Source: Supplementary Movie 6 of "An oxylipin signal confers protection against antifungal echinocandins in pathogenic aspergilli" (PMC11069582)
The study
The authors grow the mould Aspergillus fumigatus and related species with echinocandins, drugs that block synthesis of the cell wall polymer beta-1,3-glucan, and with oxylipins (oxygenated fatty acid signals, some made by the fungus itself), and test how these compounds affect growth and survival.

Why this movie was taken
It is one of four matched conditions for the wild-type laboratory strain CEA10 (vehicle only, oxylipin only, caspofungin only, both). This one is the oxylipin without the drug: conidia (spores) in liquid glucose minimal medium at 37 °C with 10 µg/mL of the oxylipin 5,8-diHODE plus 1% DMSO, the solvent control for caspofungin. Single panel, phase microscopy, 10X objective, no fluorescent marker; grey levels show only how the sample alters light. One image every 15 min for 21 h, from 3 h to 24 h after inoculation. Scale bar 100 µm. The file repeats frames, so many consecutive frames are identical.

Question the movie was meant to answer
How do conidia of this strain behave over a day with 5,8-diHODE in the absence of caspofungin?

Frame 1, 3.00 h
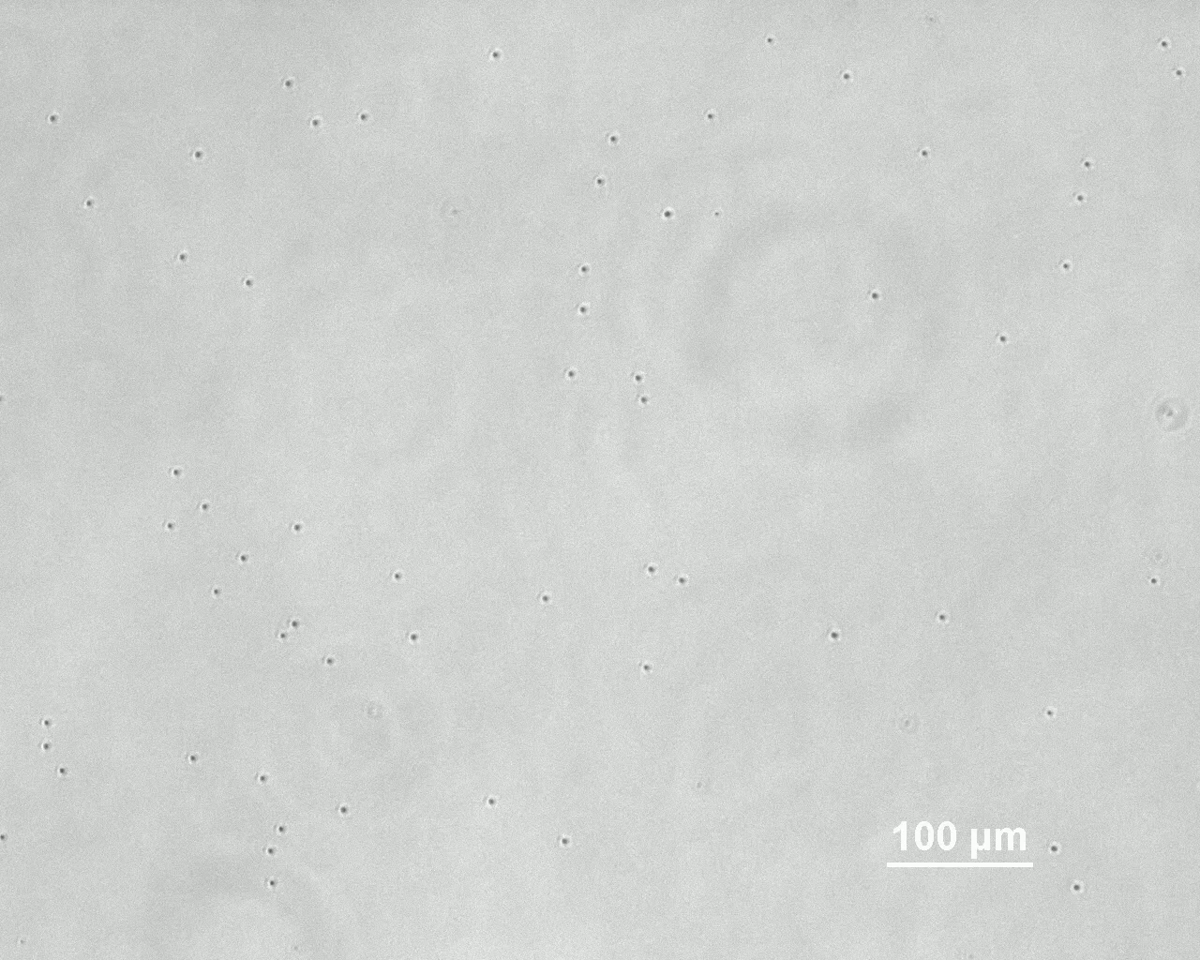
Each small body is a conidium of *Aspergillus fumigatus*, a single dormant spore whose wall of beta-1,3-glucan, chitin and other polysaccharides is normally coated by melanin and water-repelling hydrophobin rodlets. In other work, water, warmth and glucose break dormancy: the spore restarts metabolism and translation, takes up water and swells evenly, then sets up a polar axis and pushes out a germ tube. The tube becomes a hypha that grows at its tip, where vesicles deliver membrane and wall-making enzymes, including the glucan synthase that caspofungin blocks. Septa and lateral branches follow, building a mycelium.

Here the drug is absent, so glucan synthesis should be intact. The added signal is 5,8-diHODE, which *A. fumigatus* can make from linoleic acid through the oxygenase PpoA and which is reported to promote lateral branching while stunting apical growth (PMC7557911). The movie tests whether it alone alters germination, elongation, branching or survival; judging that needs the vehicle movie.

At 3 h the population is still before polarity: roughly sixty conidia lie scattered, mostly singly, as compact round bodies without germ tubes. They are probably in early swelling, but at 10X they span only a few pixels, so neither swelling nor viability can be judged from this frame.

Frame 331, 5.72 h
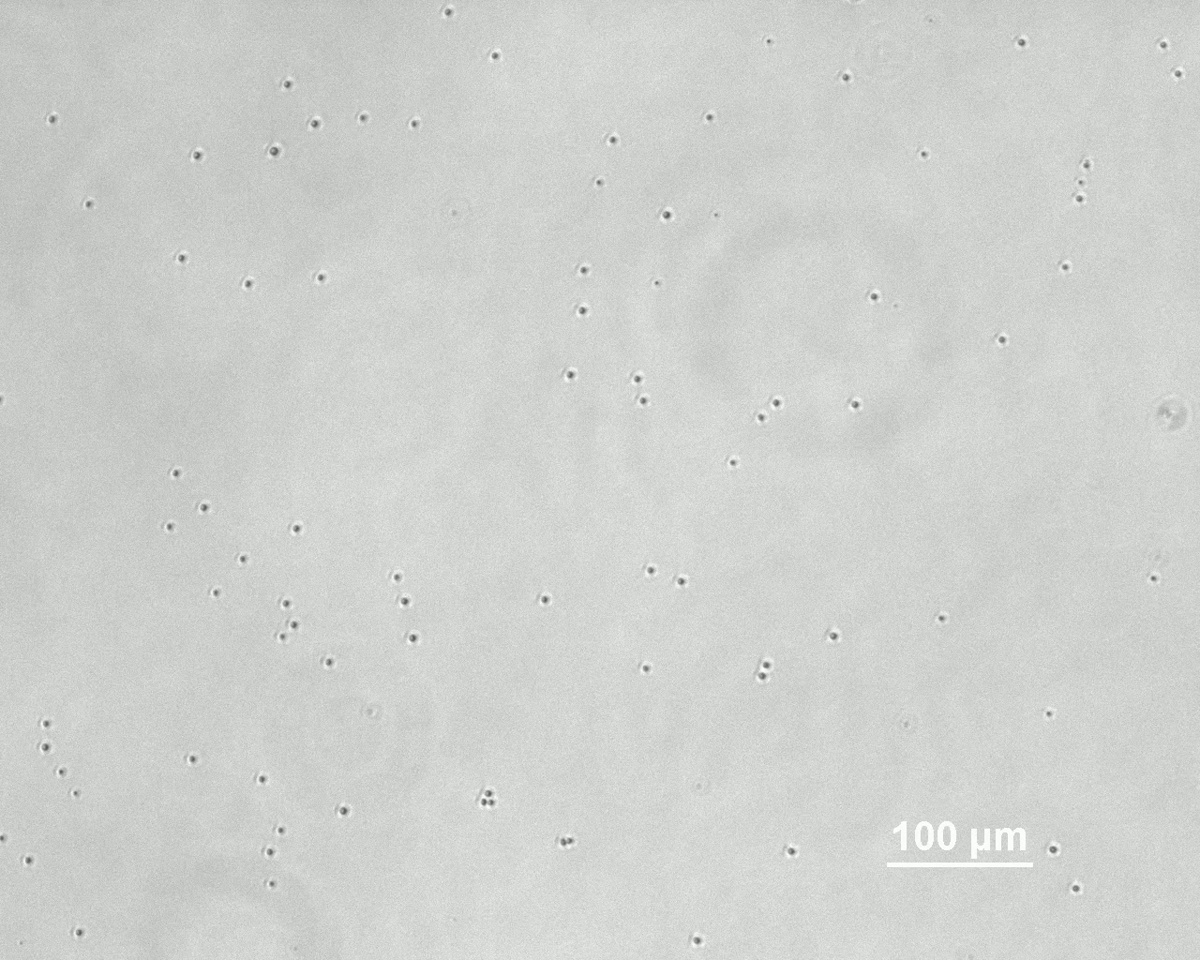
The conidia are probably still in isotropic growth: none has pushed out a visible germ tube by 5.72 h. Those that have stayed in place since 3 h have broadened steadily, by about a fifth in apparent diameter (roughly 4.6 to 5.5 µm, blur included). This fits water uptake and swelling while the wall is loosened and new polymer is inserted all around the cell, before growth is focused at one site. The gain is small, but it builds up step by step while the tiniest bodies stay unchanged, so swelling explains it better than a focus shift.

The population in view rises from about sixty to about eighty because conidia sink from the liquid, not because they multiply. Newcomers appear at full size in empty places, and some land beside others, building pairs and one trio stepwise. Clumping probably reflects chance landing plus sticky surfaces exposed as the rodlet layer is lost. Late arrivals may also differ in developmental stage.

No conidium visibly bursts, but whether 5,8-diHODE delays polarity needs the vehicle movie.

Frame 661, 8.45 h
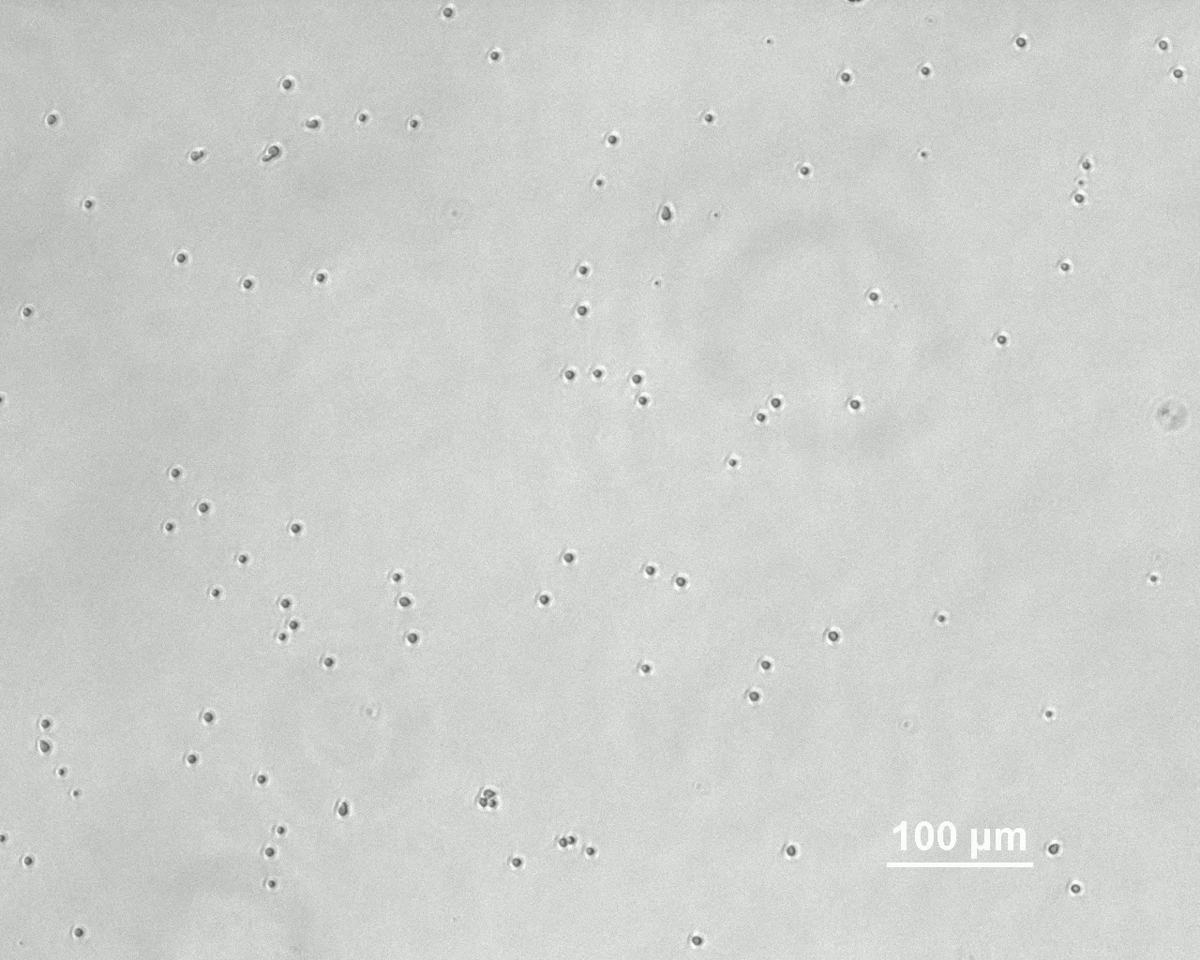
The first conidia are breaking symmetry: by 8.45 h, about six of nearly ninety have stretched into pear or peanut shapes with a short one-sided bulge, most clearly in the last half hour. These are probably emerging germ tubes. In other work, Cdc42-family GTPases mark one cortical site, and actin then focuses vesicle delivery and wall synthesis there.

Several of the first to polarise were already among the largest, darkest conidia at 5.72 h, so they were probably further through swelling. Most of the rest remain round but have broadened gradually while staying in place, which strengthens the case for isotropic growth. A few very small bodies have not changed and may be dormant spores or debris.

More conidia have settled, already swollen, so they developed while suspended. One touching pair separated at about 6.6 h, so contact does not always mean firm adhesion. Germination proceeds with 5,8-diHODE present, and no conidium visibly bursts.

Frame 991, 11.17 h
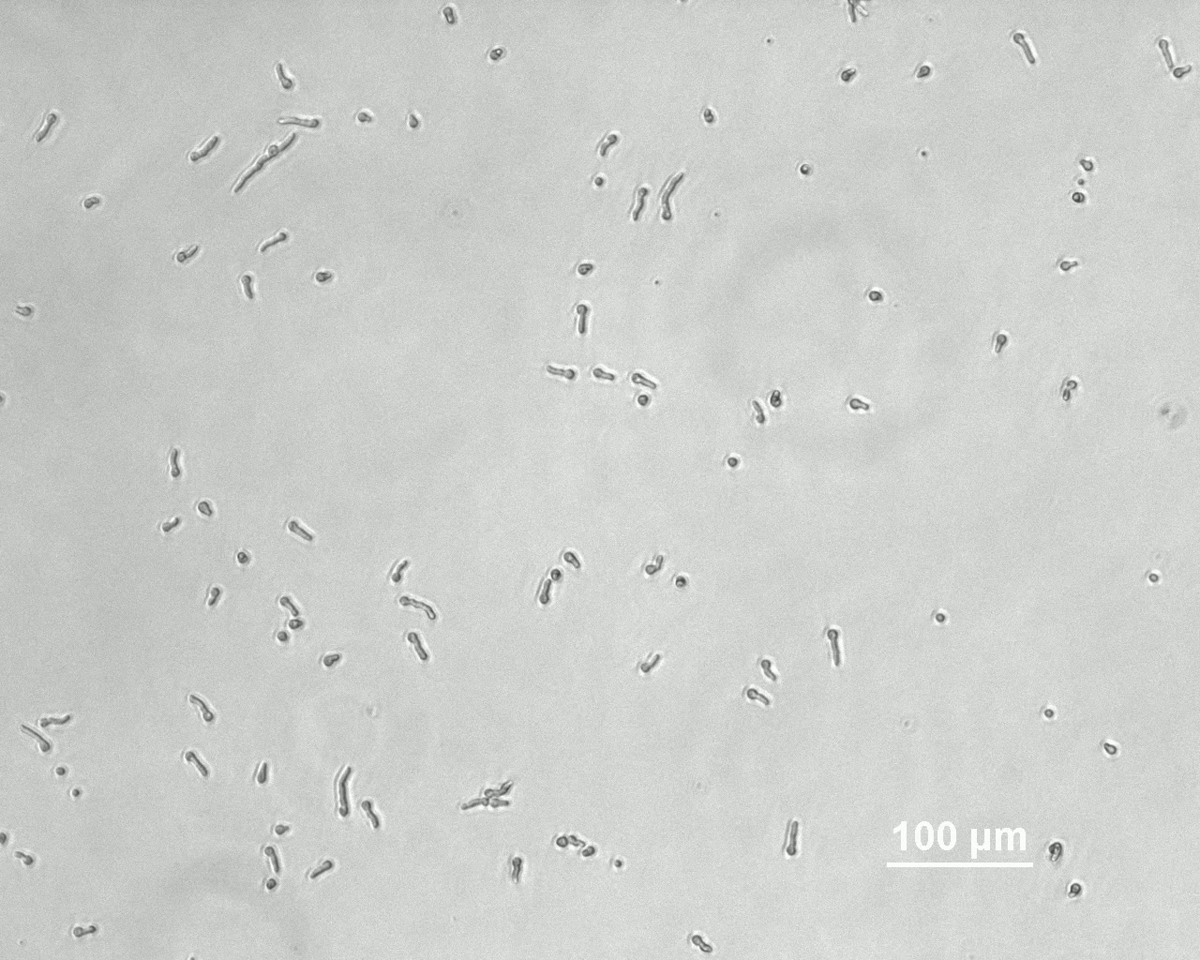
Most of the population has now switched from swelling to polarised growth: about three-quarters of the conidia carry a germ tube or clear bulge by 11.17 h, with most of this recruitment after 9.4 h. Several early bulges have become the longest tubes, supporting their reading as emerging germ tubes. The round spore body stays recognisable at one end while the tube lengthens at nearly constant width, as expected if actin-guided vesicles concentrate membrane and wall synthesis at the tip.

Leading tubes are roughly 25-30 µm long, having gained about 10 µm per hour. One longer germling, near 55 µm, extends from both sides of a single spore body: its first tube was under way by 8.45 h, and a second emerged on the opposite side at about 10.4 h. Having built one tip, the spore can thus set up a second polarity site at the other pole.

Timing still varies: smaller conidia mostly lag, and the tiniest bodies have not changed. Some newcomers settled with tubes already formed. No tube visibly bursts, and no clear lateral branch has appeared, so these frames cannot yet show any branching effect of 5,8-diHODE.

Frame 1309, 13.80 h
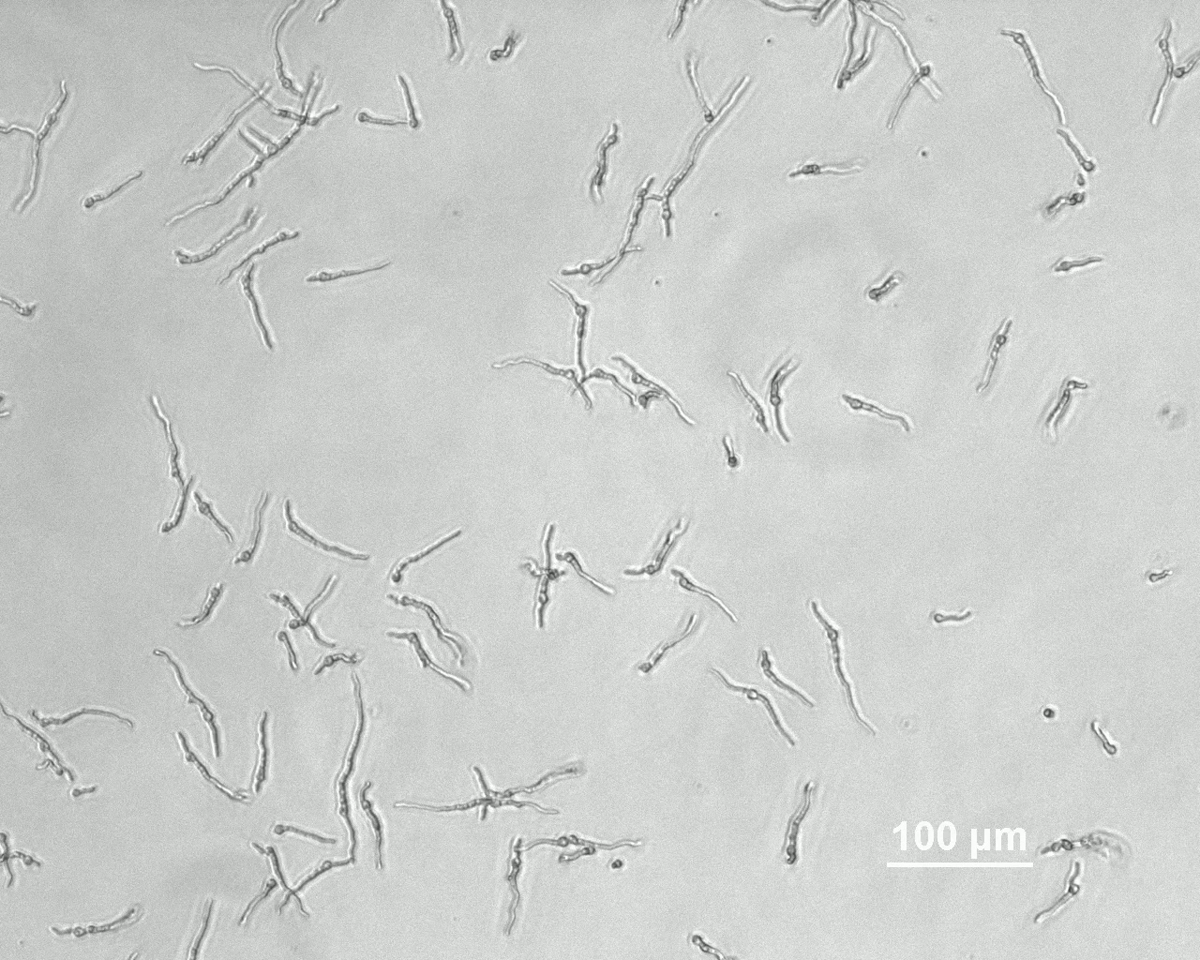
The germlings have entered fast polar extension and are becoming young hyphae. Leading tips that had gained about 10 µm per hour now gain roughly 20-25, and the longest tube reaches about 100 µm from its spore by 13.80 h. A longer tube probably has more cytoplasm making vesicles for its tip, so glucose is turned into membrane and wall faster.

Many spores have also opened a second growth site, usually opposite the first tube, leaving the spore body in the middle, as the 55 µm germling did earlier. That germling also carries short side outgrowths close to its spore body, the first of them visible from about 12 h: the first probable lateral branches. Several other apparent forks are crossings between neighbours, and fusion cannot be judged.

Almost all the remaining round conidia have germinated, some only after 12.5 h; just a couple of them and the tiniest bodies stay unchanged. No tip visibly bursts. 5,8-diHODE therefore permits sustained growth, but whether it promotes this branching needs the vehicle movie.

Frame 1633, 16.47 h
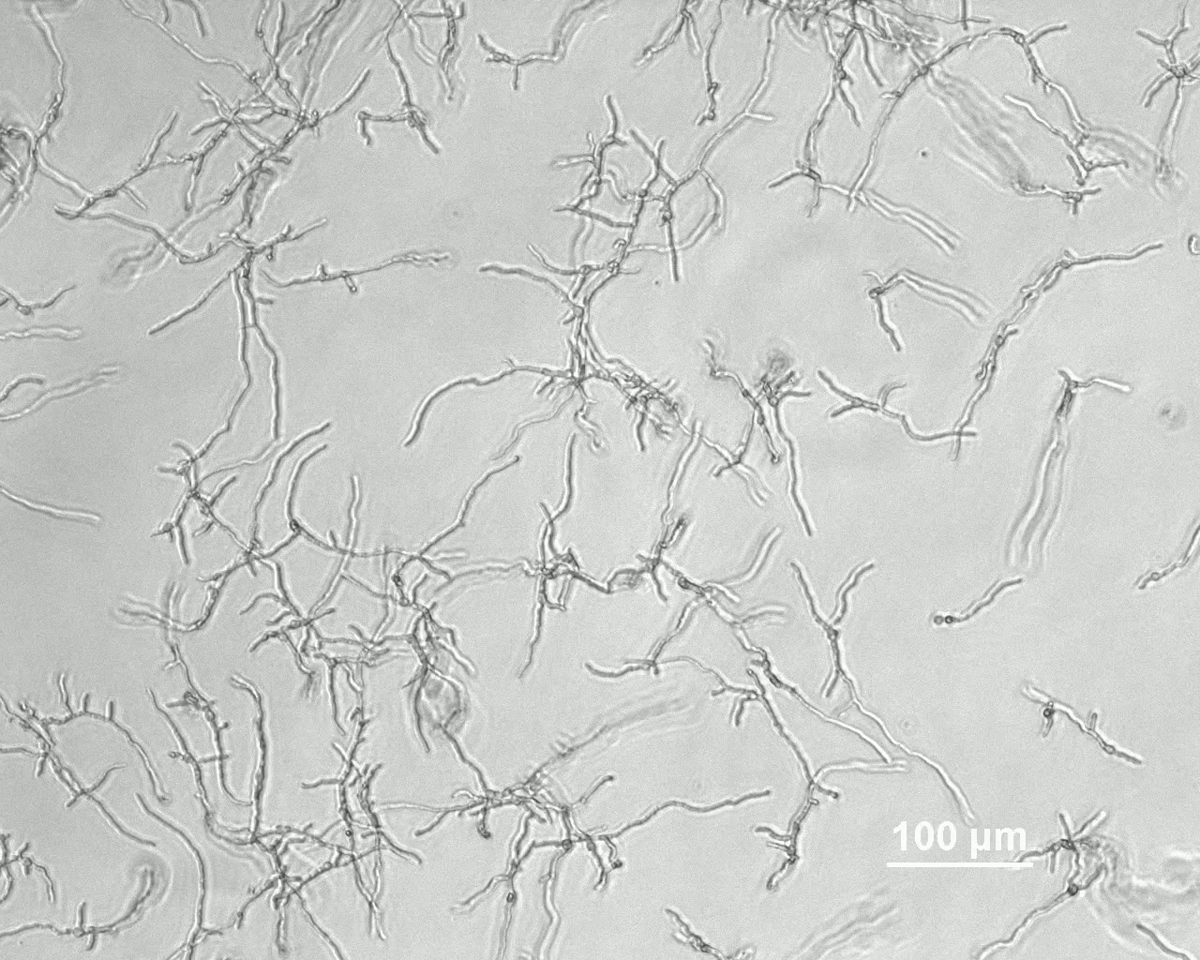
The young hyphae have become branching mycelia, adding new tips as well as lengthening old ones. Short side outgrowths multiply along most larger hyphae from about 14.7 h, usually well behind the tip. One arched hypha carries a comb-like row spaced roughly 15-25 µm apart. Each branch needs a new polarity site in the side wall, with local wall loosening and vesicle delivery; in other work these sites often lie behind septa, which are not resolved here.

Clear leading tips still advance about 25-35 µm per hour, only modestly faster than before, so branching now contributes much of the growth. Neighbours increasingly overlap, and some apparently continuous filaments are two germlings meeting; fusion remains unresolved. Late germlings stay short and sparsely branched, so developmental age still matters.

Blurred filaments are probably growing out of the focal plane. One rounded haze at such a tip could suggest lysis, but it develops gradually while neighbouring hyphae keep growing. The branching fits the reported 5,8-diHODE effect, but also normal maturation.

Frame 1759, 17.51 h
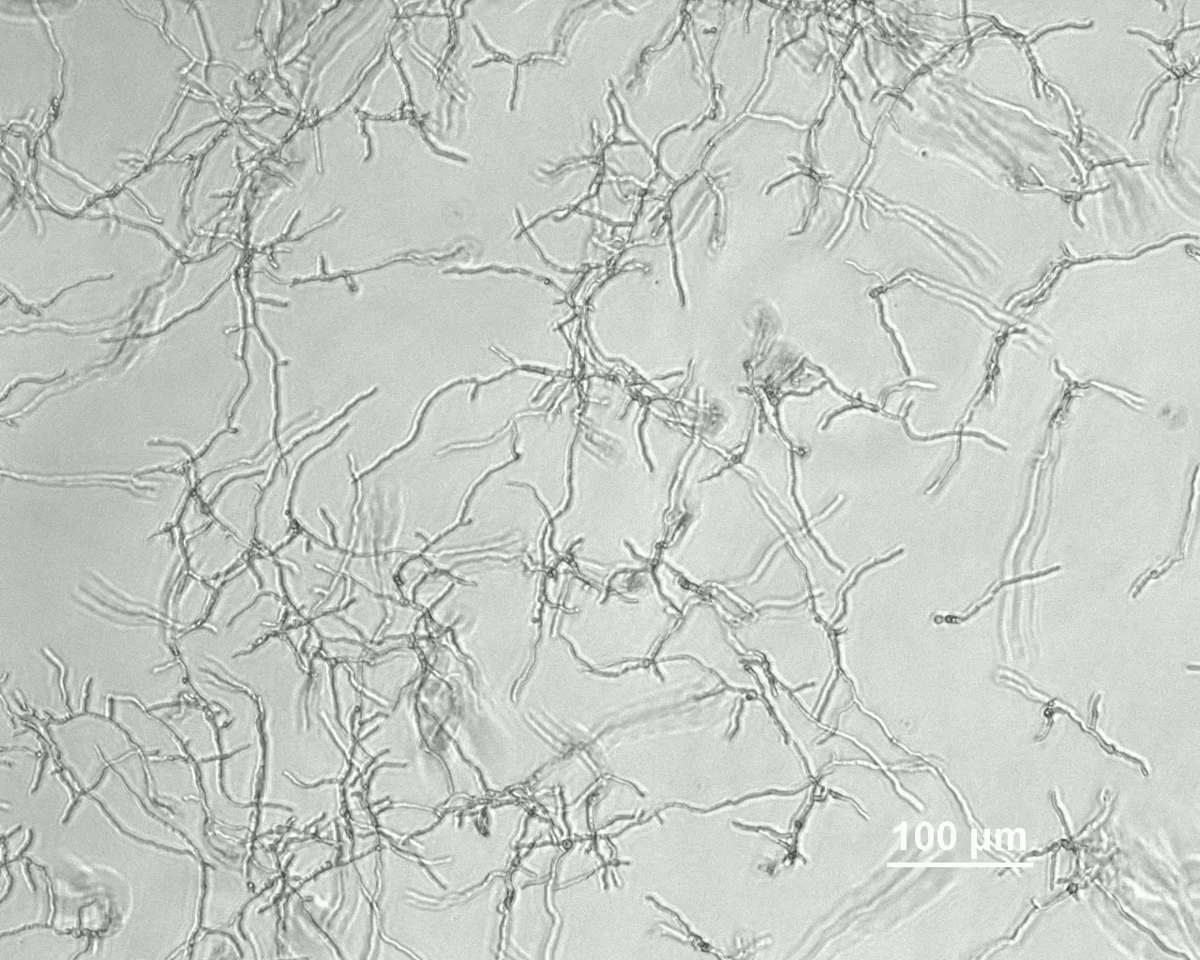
The mycelia are still growing at full pace, and growth is shared unequally among tips. Leading hyphae advance about 30-45 µm in the hour, slightly faster than before, while many lateral branches add only about 10-20 µm. A leading tip can probably draw vesicles from a long stretch of hypha behind it, whereas a new branch is still building its own delivery zone.

Branching and elongation remain separable. One arched hypha extends about 45 µm while keeping only short side branches behind it, and a germling that still shows its round spore body gains about 30 µm with no clear branch.

Neighbouring colonies now interlock: two opposing hyphae have grown past each other, and another tip has reached a neighbour's branches, though contact does not show fusion.

Rounded hazes have appeared at more sites, gradually, while nearby hyphae keep growing, which favours bundles rising out of focus over lysis. No tip visibly bursts, so 5,8-diHODE alone is not stopping growth here.

